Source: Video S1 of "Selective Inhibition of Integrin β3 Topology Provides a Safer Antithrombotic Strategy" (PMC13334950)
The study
The authors raise antibodies against the membrane-proximal β-tail domain of integrin β3, part of the platelet fibrinogen receptor αIIbβ3, and test how one of them, 3-17Ab, affects platelet behaviour under mechanical force and with chemical agonists.

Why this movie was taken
It is part of the ex vivo test in a collagen-coated microfluidic channel with a narrowed (stenotic) middle region, mimicking an atherosclerotic artery. Citrated mouse whole blood, with platelets stained with DiOC6 (green), was mixed with calcium chloride for recalcification and perfused through the channel. Fluorescence microscopy at the stenotic region. Two panels: top, blood with control human Fc (hFc, 1 µM); bottom, blood with 3-17Ab (1 µM). The clock between the panels is in seconds; the text gives about 2 min of recording, but the last usable frame reads 91 s and is black apart from the labels. No scale bar is seen in the frames checked.

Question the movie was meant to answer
How does platelet fluorescence at the stenotic region change over time during perfusion, and does it differ between the two treatments?

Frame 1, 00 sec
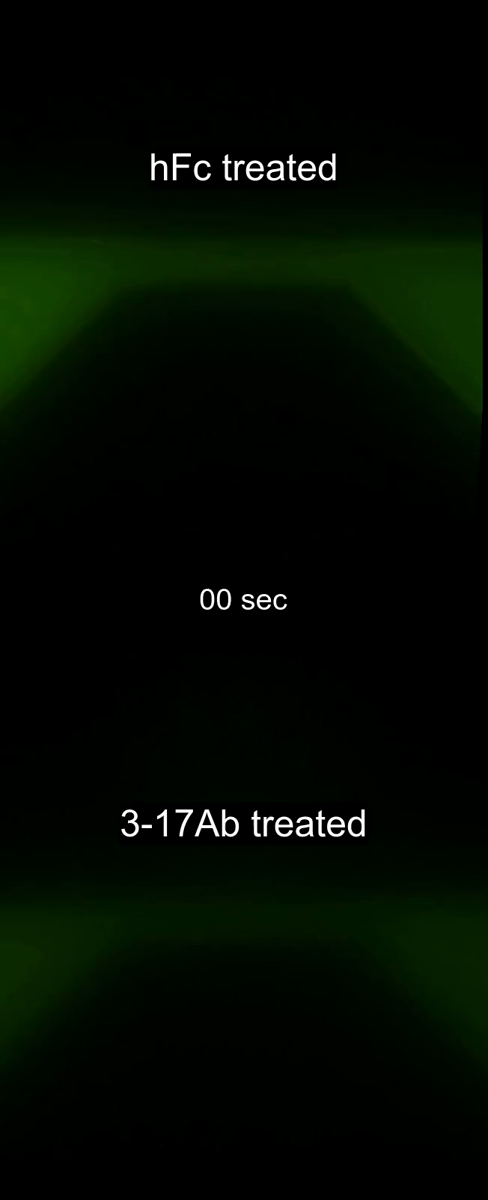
Platelets in recalcified mouse blood are flowing through a collagen-coated channel whose narrowed throat imitates an atherosclerotic artery. From other work, blood accelerates through such a throat and wall shear rises. Von Willebrand factor captured on collagen slows platelets through GPIbα, and GPVI and α2β1 then bind the collagen itself. Signalling from these receptors, reinforced by ADP, thromboxane and the thrombin that restored calcium allows, switches αIIbβ3 to its high-affinity state, so fibrinogen and von Willebrand factor can bridge platelet to platelet. Force also acts on αIIbβ3 directly, and the β-tail domain, close to the membrane, may help govern its extension and activation. The experiment asks whether 3-17Ab, bound there, changes platelet build-up compared with control hFc.

At 0 s neither sample shows a clear thrombus. DiOC6 signal is a smooth haze filling the lumen, stronger in the wide flanks than in the throat, as expected from suspended, moving platelets; DiOC6 also labels leukocytes, so some haze may be theirs. A few faint specks on one hFc flank could be early adherent platelets, but this is uncertain. The hFc blood already starts brighter than the 3-17Ab blood, possibly from staining, platelet count or illumination, so each should be judged against its own baseline.

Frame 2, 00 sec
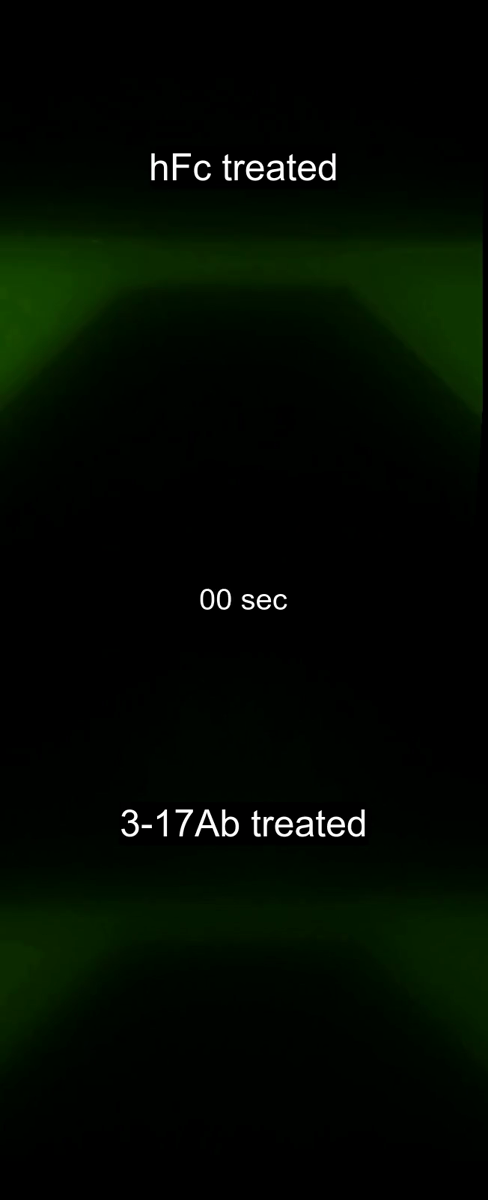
Platelets in both samples are still mostly in suspension, and neither channel has visibly built a thrombus. The clock has not left 0 s, and the DiOC6 haze keeps the same strength and distribution in the throat and flanks under both hFc and 3-17Ab. This pair therefore serves as a baseline and says nothing yet about the antibody.

Under hFc, the faint specks in one flank, and one by the straight wall near one end of the throat, look the same as before. That is weak evidence that cells are held there, because the two images are nearly identical and probably repeat one camera exposure, so a freely flowing platelet would not have had time to move. The specks could be a few cells already held on collagen, or fixed debris. Growth would be the better test: if αIIbβ3 is recruiting further platelets, such spots should enlarge and brighten above the haze.

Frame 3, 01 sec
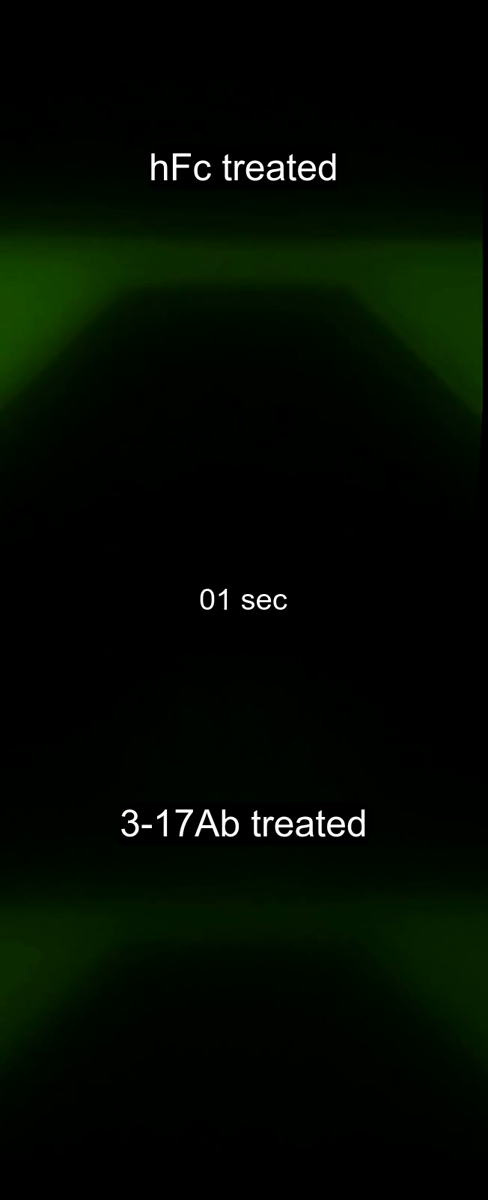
Platelets in both samples are still carried through the throat without visibly building a thrombus. After about one second the DiOC6 haze remains smooth under hFc and under 3-17Ab, and the brightening of a few percent in the hFc channel is too slight and diffuse to count as local accumulation. The faint specks in the hFc flank no longer stand out, so they were probably brief contacts that let go, passing cells, or image noise. The one by the straight wall is different: it dims but stays at the same spot, so a cell, or a piece of debris, may already be held there.

This lag is expected. In other flow assays, tethering through von Willebrand factor and GPIbα can happen within a fraction of a second, but clumps bright enough to rise above the flowing blood usually need seconds to minutes of collagen signalling, αIIbβ3 activation and repeated recruitment. Single tethered platelets could be hidden in this haze, so the frames cannot exclude early adhesion or yet separate the treatments.

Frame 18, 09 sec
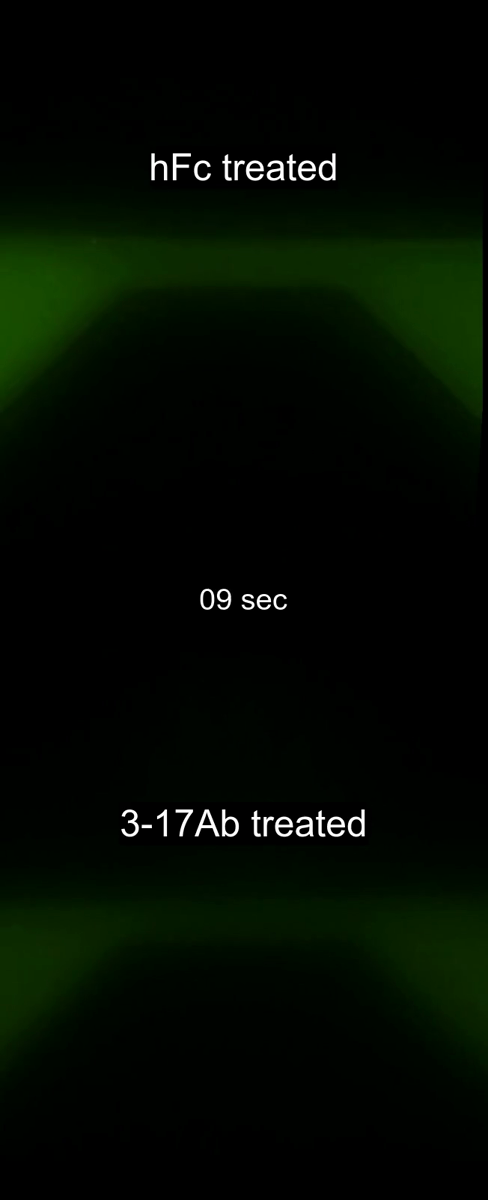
Most platelets in both samples are still passing through, and by 9 s neither throat holds a visible thrombus. The DiOC6 haze has risen by roughly a tenth since the start, and by a similar proportion in both samples: about 9% in the hFc throat and 6% in the 3-17Ab throat, with about 10-12% in the flanks. Because both treatments share it, this rise is not an antibody effect. It could reflect more platelets arriving, a thin layer of single platelets settling on collagen, or a drift in staining or focus.

A faint pinpoint persists beside the straight wall near one end of the hFc throat, at the spot where a speck has been visible since the start. It may be a held platelet, and it is only slightly stronger than at 1 s, so it has not grown into a clump. Probably any adhesion so far is limited to scattered GPIbα and collagen-receptor contacts, before αIIbβ3 bridging has stacked enough platelets to outshine the flowing blood.

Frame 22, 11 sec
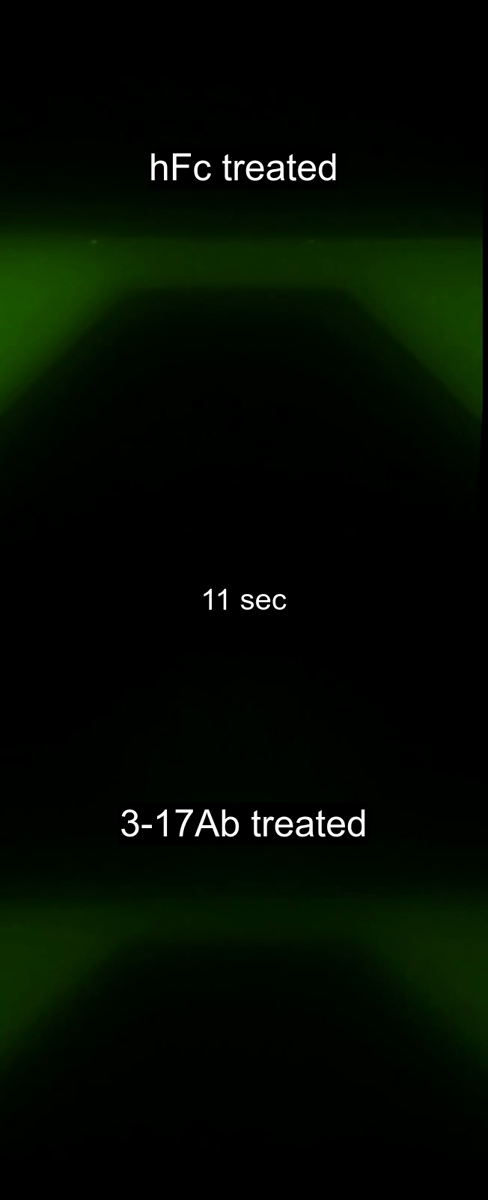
Under hFc, a first small cluster of platelets is probably starting to form on the straight wall near one end of the throat. The pinpoint that has been held there since the start more than doubles its contrast in about two seconds and now stands out from the flowing blood, and a much fainter spot appears on the same wall toward the other end. Staying put under flow while gaining DiOC6 signal fits a held platelet capturing others better than fixed debris, though a bright leukocyte or a small aggregate arriving from upstream and sticking at that site is not excluded.

If it is recruitment, collagen signalling has probably begun activating αIIbβ3 on the first platelets, letting fibrinogen or von Willebrand factor hold newcomers. The hFc haze also rises by about 5% in the throat and 8-11% in the flanks over the same two seconds, against about 2% or less under 3-17Ab. That is the first hint of a difference, and could reflect scattered single platelets settling, but most platelets still pass through. The 3-17Ab sample shows no comparable spot, but one or two spots in a brighter sample are too few to credit the antibody.

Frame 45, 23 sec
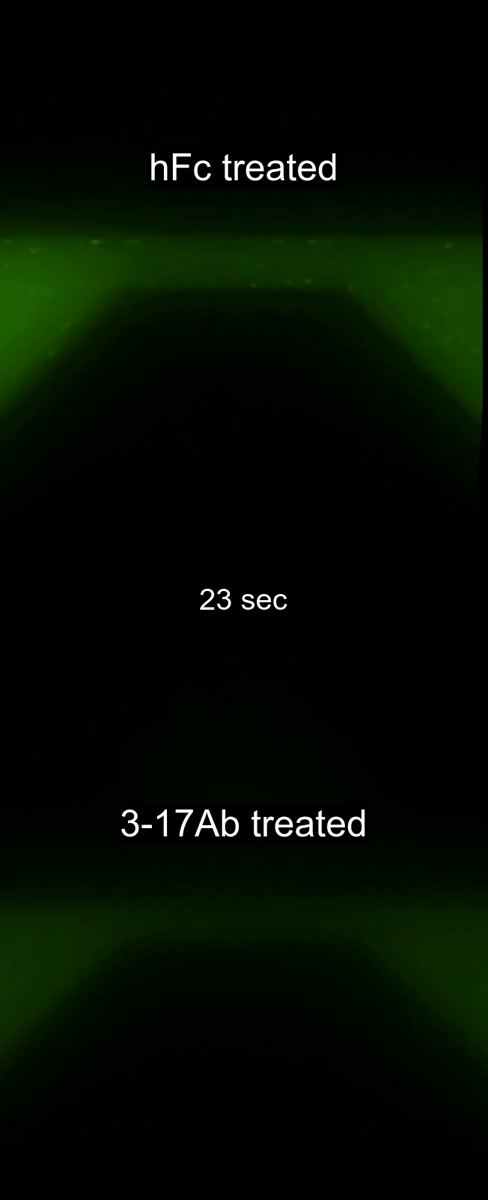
Platelets under hFc are now being held at many separate sites, so scattered adhesion is turning into early thrombus formation. The first cluster on the straight wall persists. A few faint spots join it through the teens of seconds, and by 21-23 s many more dot that wall, the opposite throat wall and its corners, and both flanks. This makes debris or one stray leukocyte an unlikely explanation for the pattern as a whole.

The sites do not light up together. Clear spots accumulate steadily, from about 12 at 15 s to about 30 at 23 s, which fits platelets landing on collagen at different moments, each needing its own delay before activation. They probably release ADP and thromboxane, and activated αIIbβ3 then lets them hold passing neighbours. Several wall spots are drawn out along the channel, as expected if shear stretches small aggregates, though motion blur could do the same. Most platelets still flow past, and the throat remains open.

Under 3-17Ab, the haze stays smooth without distinct spots. This is the first suggestive difference between treatments in spot formation, but that sample is dimmer and less sharply focused, so single adherent platelets could be missed.

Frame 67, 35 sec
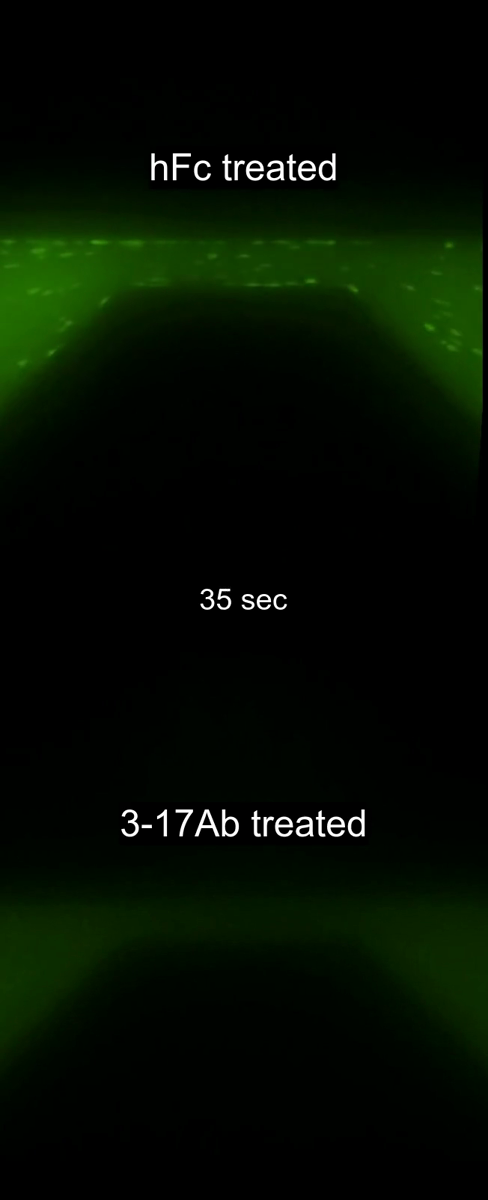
Platelet aggregates under hFc are now both growing and multiplying. Those held by 23 s keep their positions and brighten over the next 12 s, while new ones appear between them, most noticeably from about 27-29 s. Along both throat walls, some have lengthened into short, nearly joined streaks. Spots away from the side walls also stay put, so they probably sit on the channel's floor or ceiling.

Growth at fixed sites fits αIIbβ3 on held platelets capturing passing ones through fibrinogen or von Willebrand factor, with ADP and thromboxane probably activating the newcomers. The aggregates lie parallel to the local wall, including the sloping flank; because they stay in place, motion blur now looks unlikely, and shear-aligned growth fits better. The throat remains open.

Under 3-17Ab, the haze barely changes and no distinct aggregates appear. The widening difference is consistent with impaired αIIbβ3-dependent recruitment, but weaker initial adhesion, or the dimmer, softer image, could contribute.

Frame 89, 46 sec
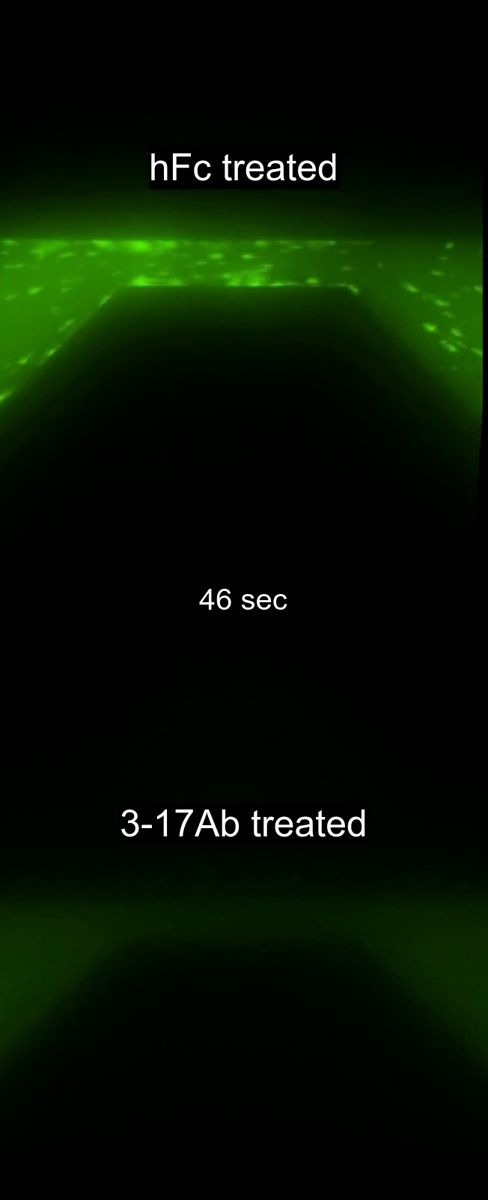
Under hFc, separate platelet aggregates are merging into thicker wall thrombi that begin to reach into the throat. Near one end, a mass on the straight wall thickens from about 38 s. The wall opposite follows by about 43-44 s, and by 46 s another irregular clump rises farther along that wall. Small aggregates elsewhere mostly brighten in place, so growth is now fastest where platelets have already accumulated.

That pattern fits positive feedback: αIIbβ3 holds newcomers, and crowded platelets probably concentrate ADP, thromboxane and thrombin around themselves. As the masses narrow the gap, local shear may also rise and favour von Willebrand factor-dependent capture. The adjoining flank's haze brightens too, perhaps from platelets adhering out of focus or slower flow, although scattered thrombus light contributes. The throat is narrowed but not visibly blocked.

Under 3-17Ab, the haze hardly changes over this interval and shows no distinct aggregates, while mean throat signal under hFc roughly doubles. The contrast increasingly favours impaired thrombus growth, but cannot separate reduced αIIbβ3 bridging from weaker initial adhesion.

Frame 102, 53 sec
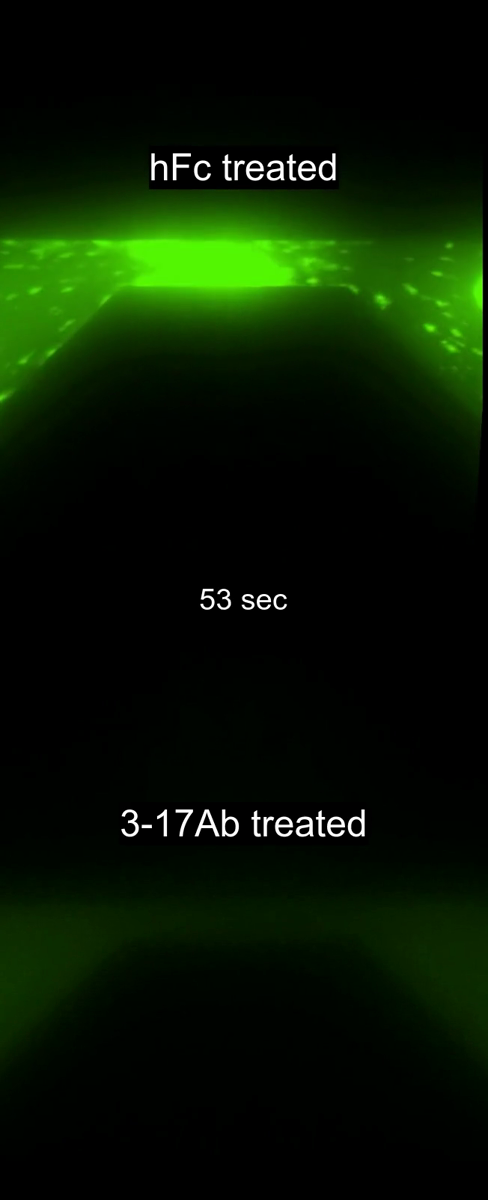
Under hFc, the wall thrombi fuse into one platelet mass that spans the throat in projection. A second bright mass begins to enter from the far edge of one flank at about 48 s. The irregular clump on the inner throat wall thickens gradually until about 50 s, then expands abruptly. By 52 s it nearly meets the mass on the straight wall, and by 53 s the gap has filled. At 52 s a large aggregate also appears, ready-made, just beyond the corner of the throat on the same flank. It was absent about a second before and then stays, so it probably arrived in the flow and lodged, whether shed by the throat thrombus or by one elsewhere.

The lag followed by fast accumulation resembles the rapid phase of high-shear thrombosis in other stenotic channels (PMC7596481). As the gap narrows, rising shear probably stretches von Willebrand factor and loads αIIbβ3, while crowded platelets share ADP, thromboxane and thrombin. Trapping of travelling aggregates may add to this, since the lodged clump suggests that some are moving; fibrin could reinforce the mass, though DiOC6 would not show it. The signal is saturated, so platelet density cannot be read, and flow may persist above or below the mass or through its pores.

Under 3-17Ab, no thrombus appears. Dim imaging could hide single platelets, but probably not a mass this large.

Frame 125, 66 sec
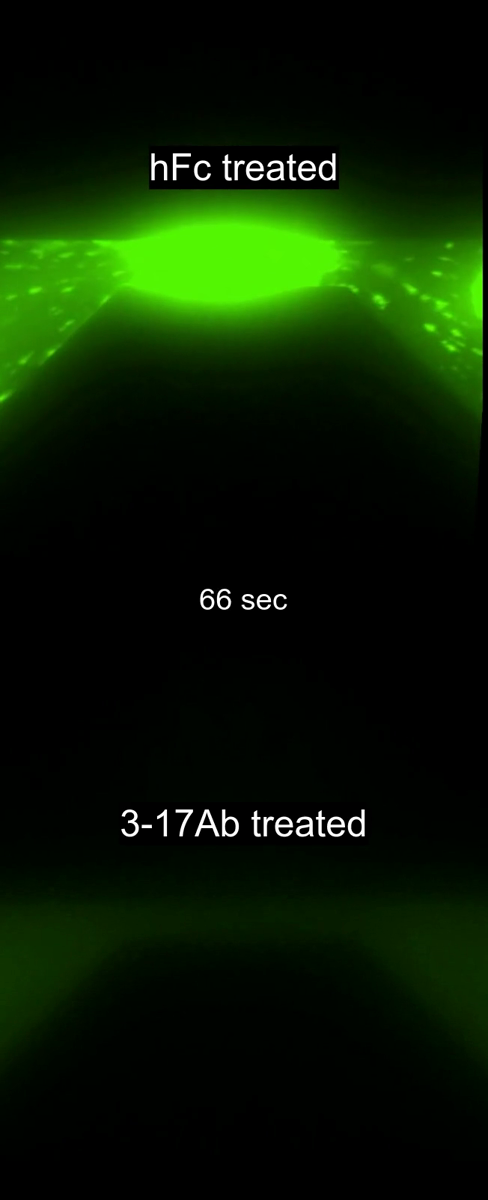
Under hFc, the platelet mass keeps packing and lengthening after bridging the throat, then slows. From 53 to about 59 s it brightens and spreads mainly toward one end of the throat, absorbing small aggregates attached there; between about 61 and 66 s its outline barely changes. The apparent bulge beyond the walls is glare from saturated signal, but its enlargement still suggests that more stained platelets accumulated.

Bridging does not stop platelet capture elsewhere. Just beyond the advancing end, a soft cloud, probably a loose or out-of-focus aggregate, appears at about 56 s and remains. In that flank, aggregates keep brightening and neighbours join, so the area they cover grows by about a quarter; in the other flank it grows by about 15%. Both rates are slower than before closure. This fits αIIbβ3 holding platelets still delivered by residual flow through or around the mass, with supply falling as resistance rises. Flow is not measured, so complete occlusion is unproven. Contraction or fibrin formation may be consolidating the mass, though neither is visible.

Under 3-17Ab, the haze drifts only slightly and no thrombus appears, so the antibody-treated sample is not simply lagging by a few seconds.

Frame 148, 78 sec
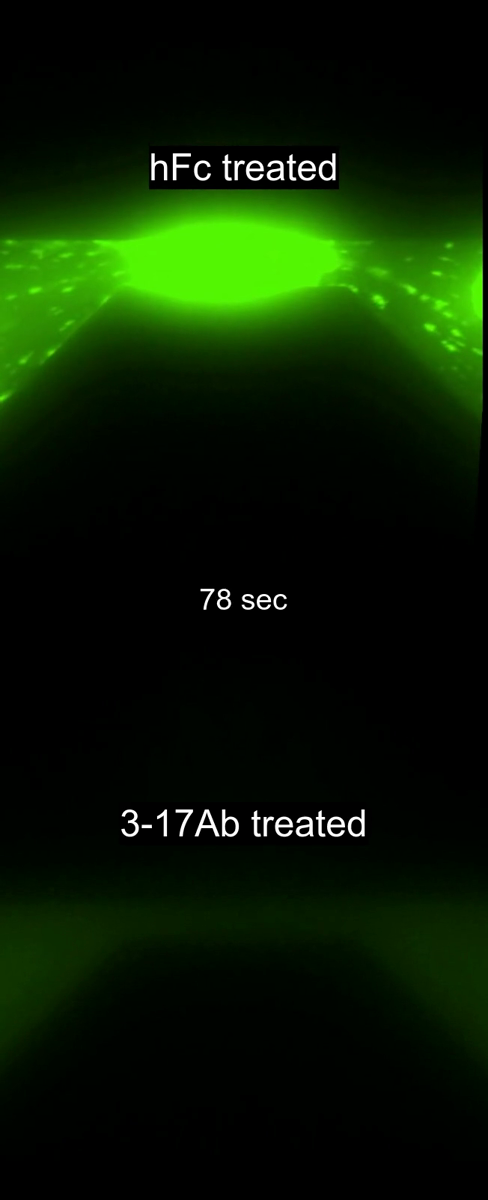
Under hFc, the throat thrombus has settled into a plateau. From 66 to 78 s the bridging mass keeps its outline, no visible piece breaks away, and the flank aggregates stay in place, gaining only slightly until about 70 s before levelling off. Saturation could hide packing inside the mass, but not in the smaller flank aggregates, many of which are unsaturated. Their late stall, well after the throat was bridged, fits a gradual loss of platelet supply.

One structure still changes. The soft cloud beyond the throat shrinks by about a third, brightens, and shifts slightly toward the throat while its neighbours hold still. Contraction of a loose aggregate would explain this, with myosin pulling through αIIbβ3 on fibrinogen or fibrin; settling into focus could do the same, and the images cannot separate them.

Holding position suggests that αIIbβ3 bridges and anchorage to collagen are strong enough for the load. If flow has nearly stopped, however, drag would be low, so stability is a weaker test of adhesion.

Under 3-17Ab, platelets still form no clear aggregates, some 55 s after hFc platelets had adhered widely. The haze is still smooth, though now about a fifth above its start in the throat and a quarter or more in the flanks. The haze alone cannot show that this blood is still flowing.

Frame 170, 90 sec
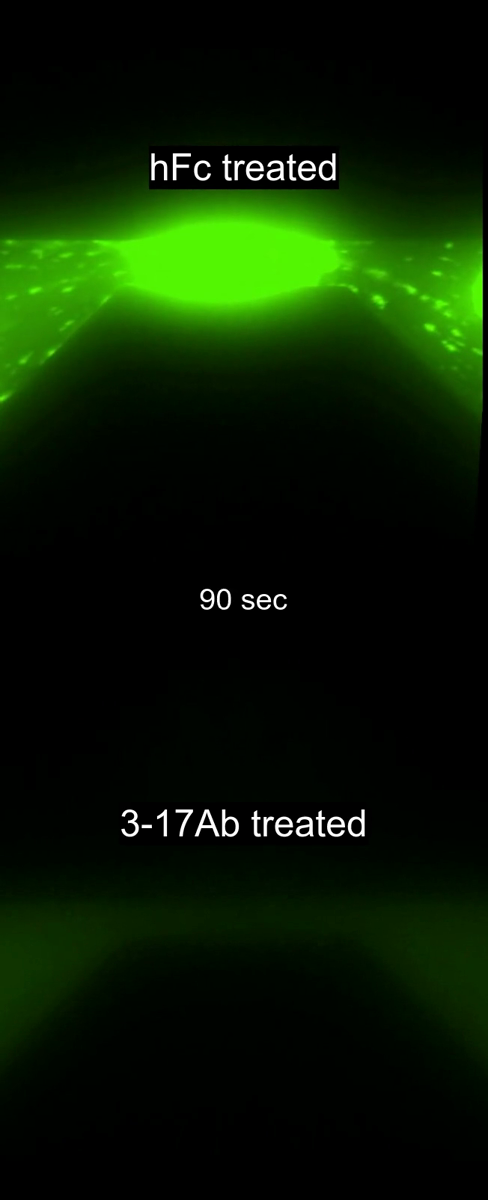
Neither platelet population changes much from 78 to 90 s. Under hFc, the bridging thrombus and the flank aggregates keep their positions, outlines and brightness, with no new adhesion and no piece visibly leaving. The cloud beyond the throat, compacting earlier, now holds its size. With growth paused for about 20 s, even at unsaturated flank sites, lack of fresh platelets remains the likeliest reason. Exhausted local activation could contribute, and without a flow measurement occlusion is still an inference.

Under 3-17Ab, there are still no clear aggregates, so over the usable recording this sample never enters the recruitment phase that hFc platelets reached by about 23 s. Its haze has crept up smoothly, by about 20% in the throat and 25-30% in the flanks since the start, which could be diffuse adhesion of single platelets or a drift in stain or light. The absence of aggregates is consistent with the antibody limiting αIIbβ3-dependent platelet-to-platelet bridging under shear. The movie cannot show whether it blocks integrin activation or ligand binding, or whether single platelets still adhere to collagen. Each treatment is also represented by one channel, with a dimmer start under 3-17Ab.

